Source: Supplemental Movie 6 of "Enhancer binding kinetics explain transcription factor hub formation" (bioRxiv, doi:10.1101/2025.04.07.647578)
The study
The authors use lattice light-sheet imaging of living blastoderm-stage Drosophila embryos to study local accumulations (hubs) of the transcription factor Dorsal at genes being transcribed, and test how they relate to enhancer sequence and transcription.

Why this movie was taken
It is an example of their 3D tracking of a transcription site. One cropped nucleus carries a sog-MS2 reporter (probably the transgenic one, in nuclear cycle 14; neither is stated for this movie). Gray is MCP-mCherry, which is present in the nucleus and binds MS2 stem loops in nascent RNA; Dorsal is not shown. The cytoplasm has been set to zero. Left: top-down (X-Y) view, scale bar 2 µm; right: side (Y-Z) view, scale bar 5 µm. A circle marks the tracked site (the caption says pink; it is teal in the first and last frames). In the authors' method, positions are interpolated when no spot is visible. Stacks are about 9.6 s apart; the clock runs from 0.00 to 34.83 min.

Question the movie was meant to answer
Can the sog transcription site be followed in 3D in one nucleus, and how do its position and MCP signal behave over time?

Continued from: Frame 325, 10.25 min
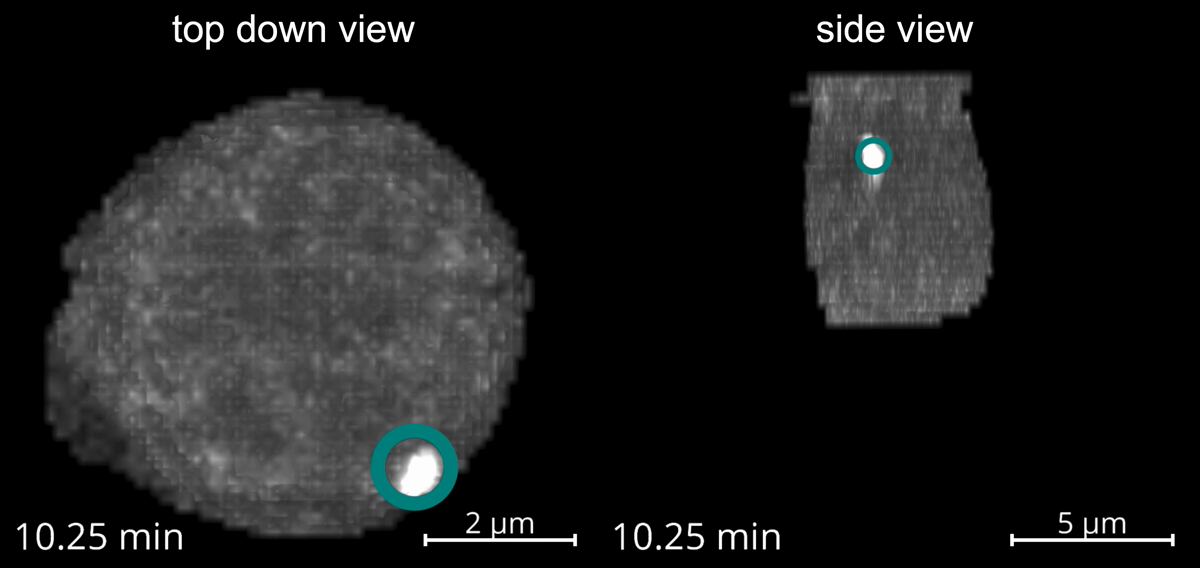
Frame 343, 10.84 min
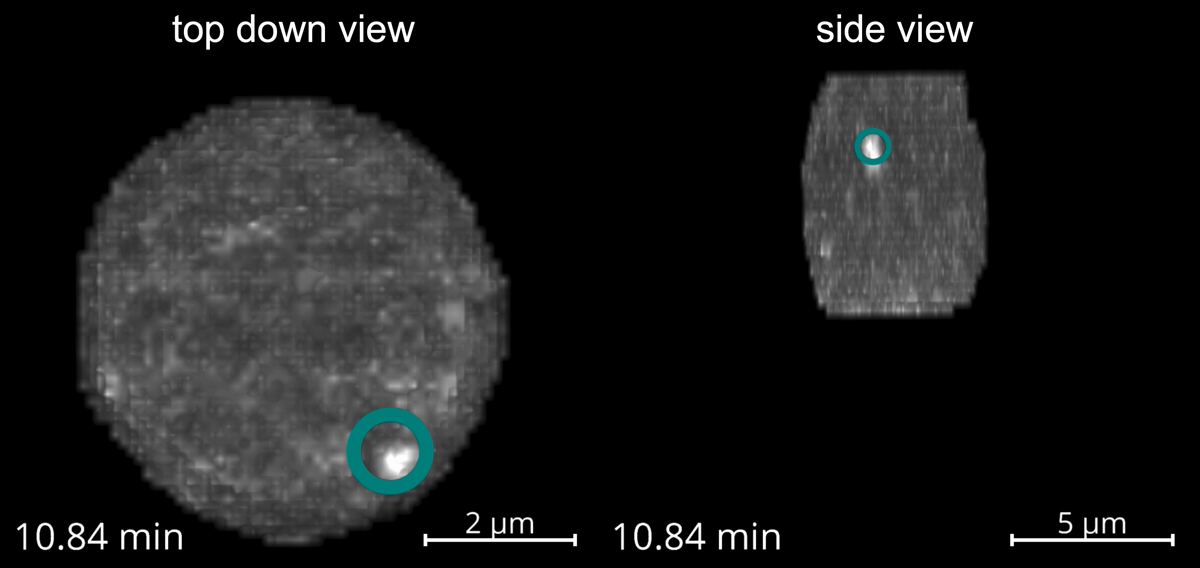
The *sog* reporter stays strongly active until 10.64 min, then loses nascent RNA signal, probably because a group of finished transcripts left faster than new polymerases replaced them. MCP still saturates the tracked site through 10.64 min. By 10.84 min only a small bright core remains inside a dimmer halo, and the deep tail shrinks in the side view too. The locus holds its depth across that last step, so a move out of focus is a less likely cause. Even so, one dim stack, like that at 9.87 min, does not yet show that the burst is ending.

The elongated signal becomes a compact single spot by 10.45 min and never splits, which weakens the case for separating sister copies. The locus drifts slowly, 0.1–0.2 µm per stack and partly with the nucleus, ending slightly farther from the edge and back up about 0.3 µm in depth.

The side lobe disappears, as expected of a masking error, and visible depth returns to about 7.5 µm, so growth may have levelled off.

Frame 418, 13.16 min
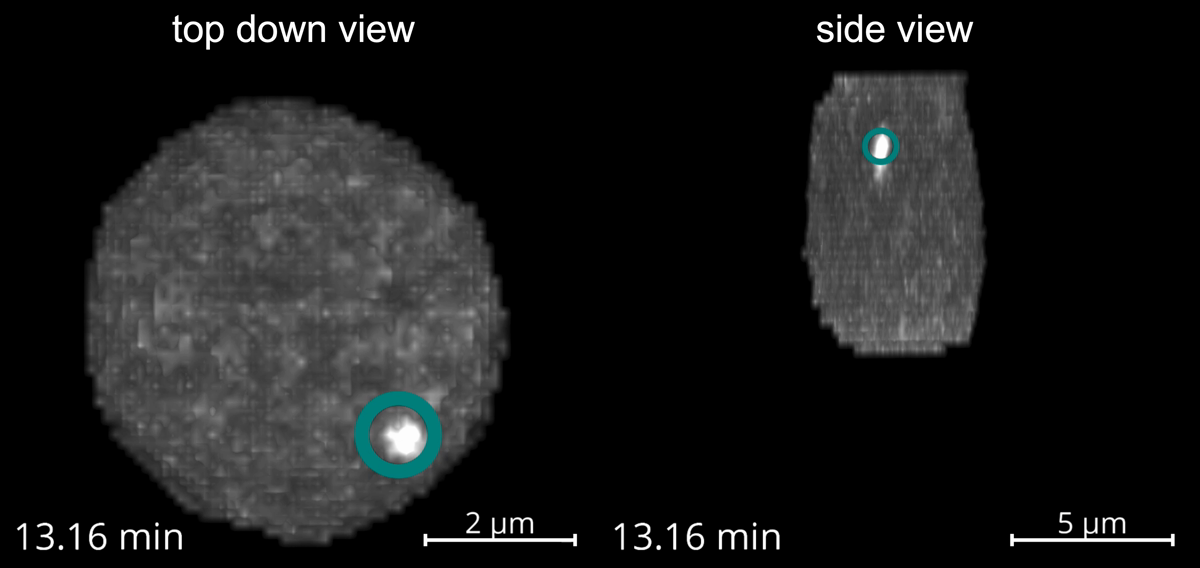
The *sog* reporter recovers from the dip at 10.84 min, so polymerases are probably still entering in groups rather than ending the burst. Its MCP core stays small through 11.22 min, a dip of several stacks that a real fall in nascent RNA can explain, then fills a broad, saturated spot by 11.61 min. From 11.80 to 12.19 min the signal is dim again, but here the assigned position also jumps about 0.5 µm inward and then almost 1 µm deeper, and at 12.00 min bright MCP lies on the circle's rim in both views. At least part of this loss is therefore misplaced tracking, and a real dip cannot be judged. At 12.96 min the circle is empty once more with bright MCP on its rim in both views, and the full spot is back at 13.16 min, about 12 seconds later. That is too quick for polymerases to clear and reload, so the locus probably stayed active outside the circle.

The nucleus is probably elongating. Visible depth goes from about 7.5 to 8.7 µm at similar width, which corrects my suggestion that growth had levelled off. The locus ends at nearly its starting depth while the far end descends, arguing somewhat against simple sinking of the nucleus.

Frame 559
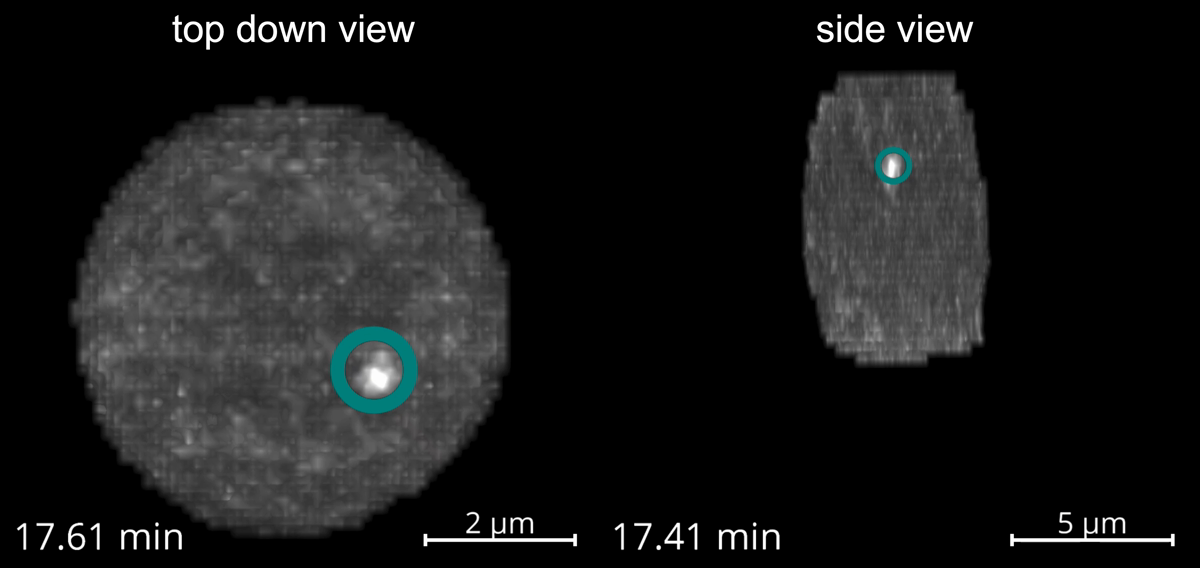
The *sog* reporter stays on but has probably passed its strongest output, with fewer polymerases now replacing finished transcripts. The MCP spot is broad and saturated at 13.16 min and still bright, though narrower, at 13.93 min. It weakens at 14.71–15.09 min and is strong again by 15.48–15.87 min, a change over several stacks that fits a lull in loading. From 16.06 min it is smaller on average and flickers: at 16.25, 16.64 and 17.03 min it is dim or nearly lost, and each time it is brighter in the very next stack, before a steady compact spot at 17.22–17.61 min. Alternation that fast is more likely the locus slipping partly out of the displayed plane than repeated clearing of polymerases. The lower average probably does mean less nascent RNA, although the free MCP pool has also faded by several percent.

The locus leaves the nuclear periphery, going with reversals from about 2.0 to 1.3 µm laterally from the nuclear centre. Activity therefore does not depend on that edge position. It also settles about 0.6 µm deeper, all after 15.29 min. Visible nuclear depth only fluctuates between about 8.5 and 9.1 µm, so elongation has slowed; some sinking of the nucleus could explain part of the locus's descent.

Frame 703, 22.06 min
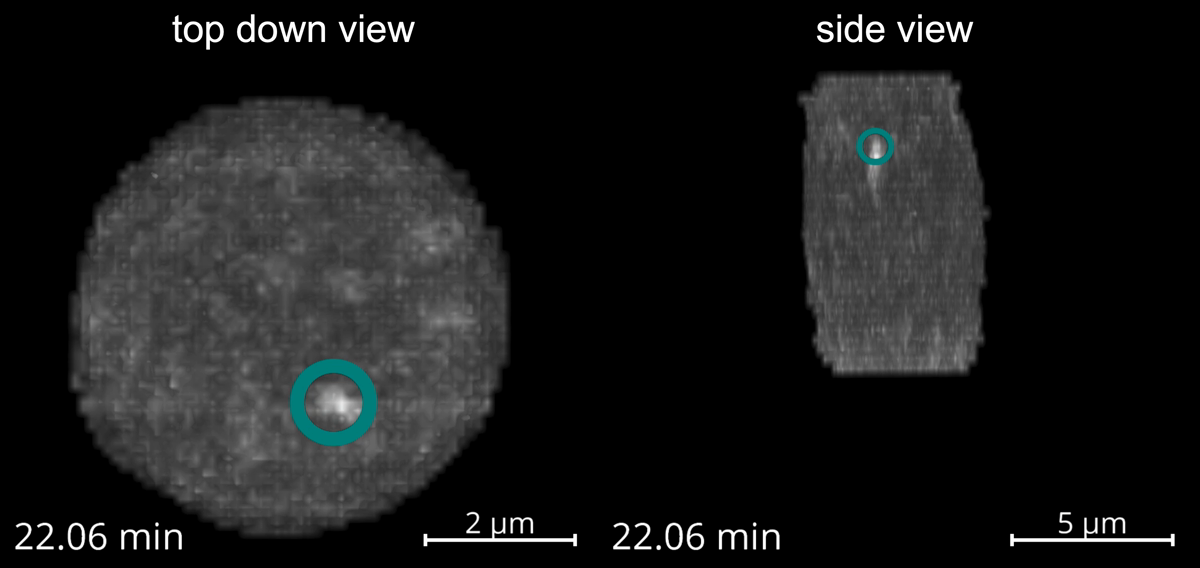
The *sog* reporter keeps firing, more weakly than in its early plateau, and probably without a true silent gap. MCP marks the locus in nearly every stack, including a brighter spot at 21.48 min. Two losses last a single stack each. At 18.00 min the circle is almost empty, but faint MCP lies just outside the ring in both views, so the tracked position was probably off the locus. At 20.51 min nothing clear remains in either view, yet a spot is back at 20.70 min, about 12 seconds later. At about 1.7 kb per minute [PMC8162642], polymerases could hardly leave and rebuild a comparable signal so fast, so a missed or misplaced site is likelier than a pause. The free MCP pool looks unchanged, so the spot's lower brightness here probably reflects fewer nascent transcripts than before. At 22.06 min the spot is modest and irregular.

The locus wanders about 0.7 µm around the nuclear centre, staying roughly 1.1–1.6 µm from it. Its depth mostly stays within one or two planes, and the shallow position in the last stack is too brief to count as a return. Visible nuclear depth edges up to about 9.3 µm, consistent with slow elongation.

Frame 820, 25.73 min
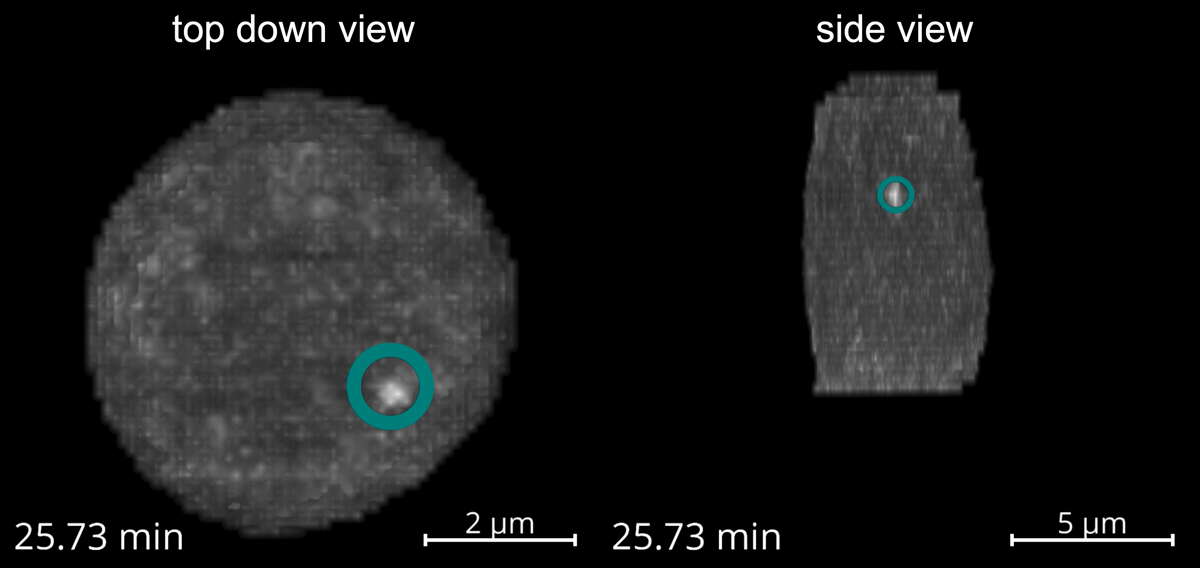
The *sog* reporter rises and falls over minutes, with its best-supported lull so far. MCP surges into a briefly saturated spot at 22.64 min, falls to a dim patch by 23.22–23.41 min and partly recovers by 23.80–23.99 min. It then drops and is undetectable at the tracked site in both views at 24.38 min. From 24.57 to 25.54 min only a faint patch is present, often at the edge of the circle, before a compact, moderately bright spot returns at 25.73 min. This low spell lasts well over a minute, long enough for the last polymerases to finish after initiation slowed or paused and for a new group to load. The off-centre patch suggests the circle was partly misplaced, so weak firing probably continued through some of it.

The locus ends about 0.8 µm deeper than its usual level at the start of this interval, and about 0.6 µm sideways relative to the nuclear centre. The far end of the nucleus descends about 0.7 µm, so nuclear elongation or sinking could explain most of the depth change, with chromatin motion or nuclear rotation adding the rest. Visible depth reaches about 10 µm.

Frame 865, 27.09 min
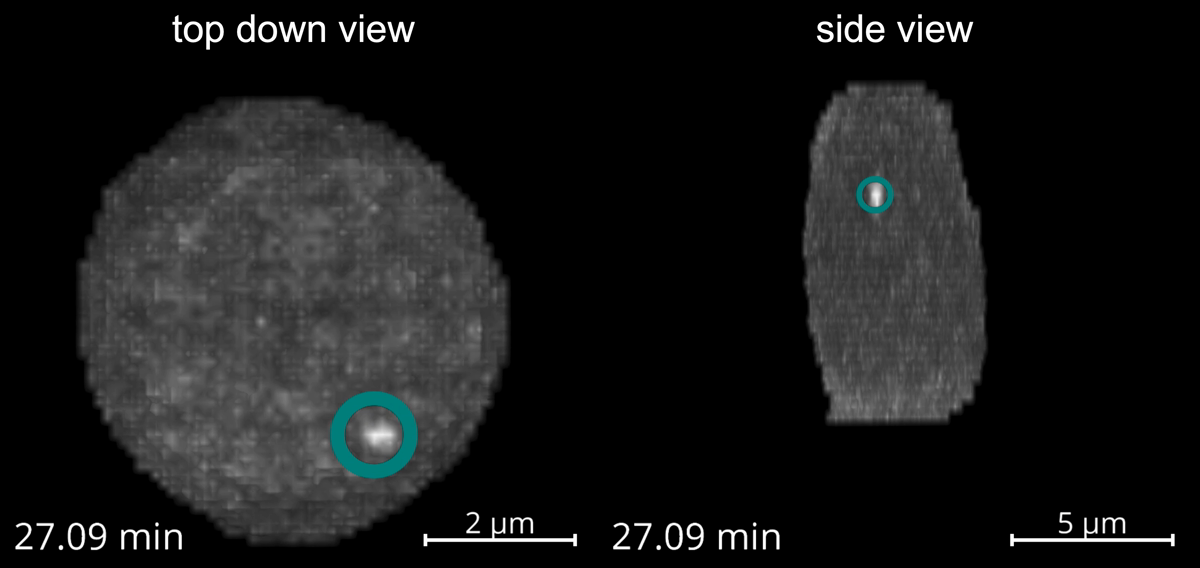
The *sog* reporter is firing steadily again after its lull, so polymerases are probably entering in groups once more, but its output stays below the early plateau. MCP forms a compact bright spot at 25.93 min, falls to a dim patch in both views at 26.12 min, partly returns by 26.31 min, and is bright again from 26.51 to 27.09 min. Even then it is only about 0.3 µm across and barely saturates, against about 0.6 µm at 7–9 min. The free MCP pool has hardly changed since about 20 min, so this modest spot probably means fewer nascent transcripts. The dip at 26.12 min lasts one or two stacks and never empties the site; the patch touches the ring, so a misplaced circle explains it at least as well as a short lull in loading. The recovery shows that the locus remains competent to fire about 22 minutes after its first clear spot.

The locus moves back outward, from about 1.5 to 1.9 µm laterally from the nuclear centre. Its depth wavers by about 0.5 µm but ends unchanged, while the far end of the nucleus descends about 0.8 µm. Visible depth reaches about 10.4 µm, consistent with continued slow elongation that the locus does not simply follow.

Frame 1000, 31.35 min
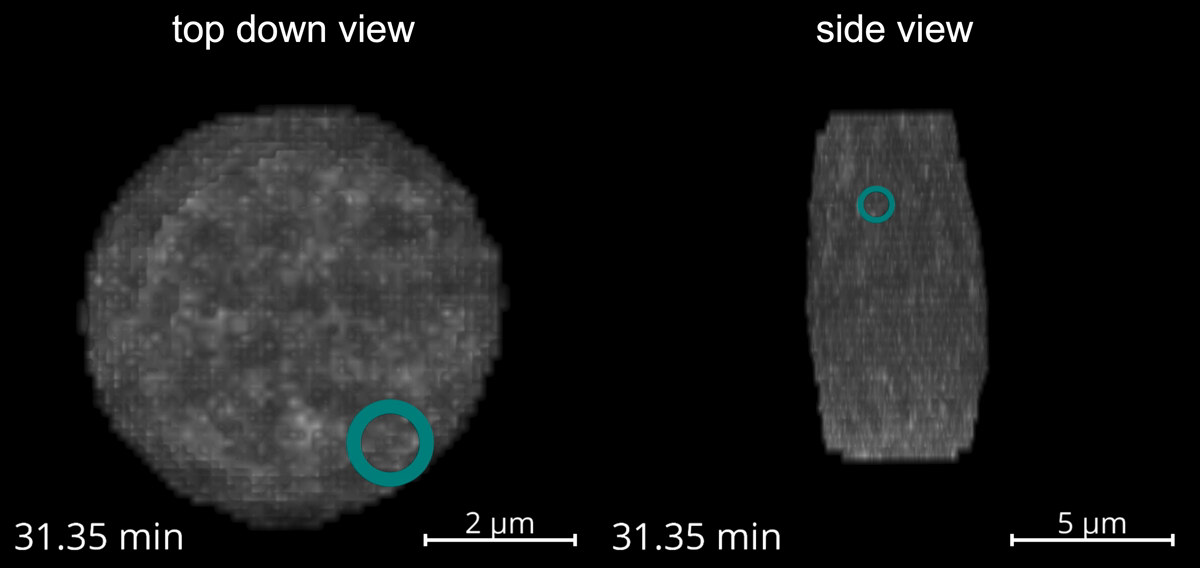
The *sog* reporter drops out of its last clear burst, and its tracked site empties, but the locus may not be fully silent. MCP fills the site at 27.09 min, fades from 27.28 min, is a small off-centre patch at 27.67 min and is near background inside the circle from 27.86 min. Initiation has probably fallen steeply, and the polymerases already on the gene finished. In the side view, however, a faint elongated patch recurs directly above the circle from about 28.83 to 29.80 min and again at 30.57 min, roughly 1–1.4 µm shallower than the assigned position and close to the depth the locus held at 18–24 min. In the top view a faint patch also shows inside the circle at 29.02–29.61 min. Each patch alone is no brighter than the most uneven MCP elsewhere, and another lies about 1 µm to the side at 29.41–29.61 min. Their repetition above one site makes weak firing that the circle missed plausible. By 31.35 min it is gone. Because the nuclear pool looks unchanged, bleaching is unlikely to explain the fade.

The circle barely moves, so its position is probably interpolated and says little about chromatin motion.

The nucleus still measures about 10.8–11.5 µm deep, and by 31.35 min both ends sit deeper, so it has probably shifted downward rather than elongated.

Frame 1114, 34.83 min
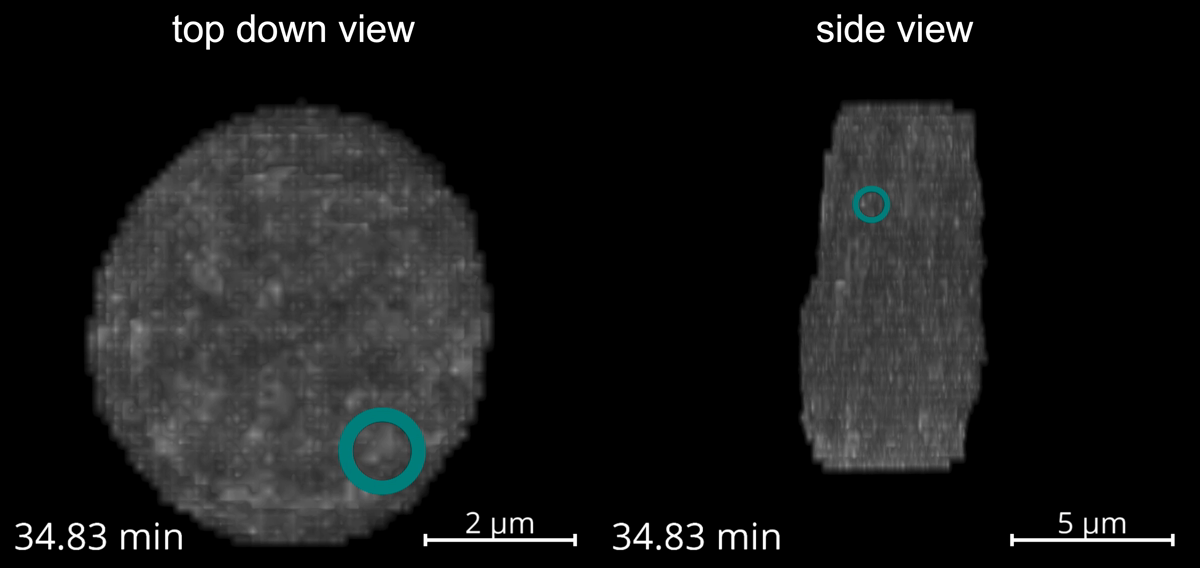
The *sog* reporter shows no clear spot to the end, so initiation at the tracked site is very low or stopped. MCP inside the circle never clearly exceeds the unevenness elsewhere. Faint patches, such as those near 32.31–32.51 min and at 34.25–34.83 min, could be weak firing or part of the free pool. Polymerases in fly embryos cover about 1.7 kb per minute [PMC8162642], so over this interval they should have cleared a gene of several kilobases, and slow finishing cannot explain the loss. A long inactive state or shutdown now fits better than a brief pause. It could reflect changing regulators: a *sog* distal reporter needs the late-acting factor Opa from mid cycle 14 [PMC7417190]. Nothing here reports such factors, and the movie ends too soon to exclude another burst. The nuclear pool remains clearly visible, making MCP loss an unlikely cause.

The circle stays almost fixed in depth and shifts only slightly sideways, so locus motion is well supported only while the gene fires, and a weak locus away from the circle would be missed.

The upper nuclear boundary stays about 1 µm deeper than before 31 min, so the downward shift persists. Visible depth is about 11 µm with the deep end now at a constant level, meaning that elongation has slowed or that the nucleus has reached the bottom of the imaged volume.

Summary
Dorsal and Zelda are known from other work to activate *sog* enhancers. Here, MCP-mCherry binds MS2 loops in the reporter's nascent RNA, so its spot reports transcription, while Dorsal itself is unseen. About 35 minutes without division fits nuclear cycle 14, since cycle 13 lasts only about 15 minutes [PMC7417190]. The reporter shows no sustained spot for over four minutes, apart from a patch at 2.71–2.90 min that may have been a first firing. It switches on clearly at 4.45 min, within one stack, and the spot grows to a plateau at about 6.6–9.3 min. Output then steps down with dips of several stacks, such as those at 10.84–11.22 and 14.71–15.09 min, probably as successive groups of polymerases replace those finishing. From about 16 min it is weaker. A lull at 24.19–25.54 min ends in a last modest burst until 27.09 min. From 27.86 min the circle is near background, although a faint patch recurs above it until about 30.6 min and may be weak firing. The free MCP pool falls by roughly a third, mostly before 20 min, so it contributes to the early decline but not to the late loss. Visible nuclear depth goes from about 3.3 to 11 µm after a small early widening, mainly elongation.

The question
Partly. The site can be followed in 3D while it fires: from 4.45 to about 27 min the circle follows a spot matched in both views (for example 6.39, 9.87 and 22.06 min). Both views behave like sections through the assigned point, so a misplaced circle makes the gene look silent. This clearly happens at 12.96 min, probably at 18.00 and 20.51 min, and at least partly at 11.80–12.19 min; losses reversed within one stack (about 12 seconds) are too fast for polymerases to clear and reload. The locus moves mostly in small, reversing steps of 0.1–0.4 µm, occasionally up to 0.8 µm, fitting confined chromatin plus nuclear motion. MCP signal rises fast, plateaus, declines with lulls and is lost. Before onset and after 27.86 min (0.00 and 34.83 min), position is probably interpolated and shows no real motion. Saturation hides peak changes, and one nucleus cannot show typical behaviour.

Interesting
1. The locus stays in the upper part of the visible nucleus, at roughly 20–35% of its depth, as the far end extends several micrometres. The Rabl polarization of centromeres and telomeres inferred in early embryos [PMC6776651] could help hold it there. Confidence is low to moderate, because the nuclear top looks cut off for most of the movie. Test: label centromeres, the envelope and the locus DNA in full-depth stacks.

2. The reporter fires both near the nuclear edge (about 2.4 µm laterally from the centre, 8.71 min) and farther inside (about 1.3 µm, 17.61 min). Output is strongest near the edge, but both change with time, and at 27 min the spot is weak although the locus is back at 1.9 µm. Lateral position alone probably does not set activity; confidence is moderate for this nucleus. Test: image lamin and an MS2-independent DNA tag, and compare burst size with distance to the lamina across many nuclei.

3. A second patch beside the spot at 9.67–9.87 min could be a replicated sister copy. Confidence is low, since it never becomes a lasting pair. Test: combine a DNA tag with PCNA to time replication, using unsaturated imaging.

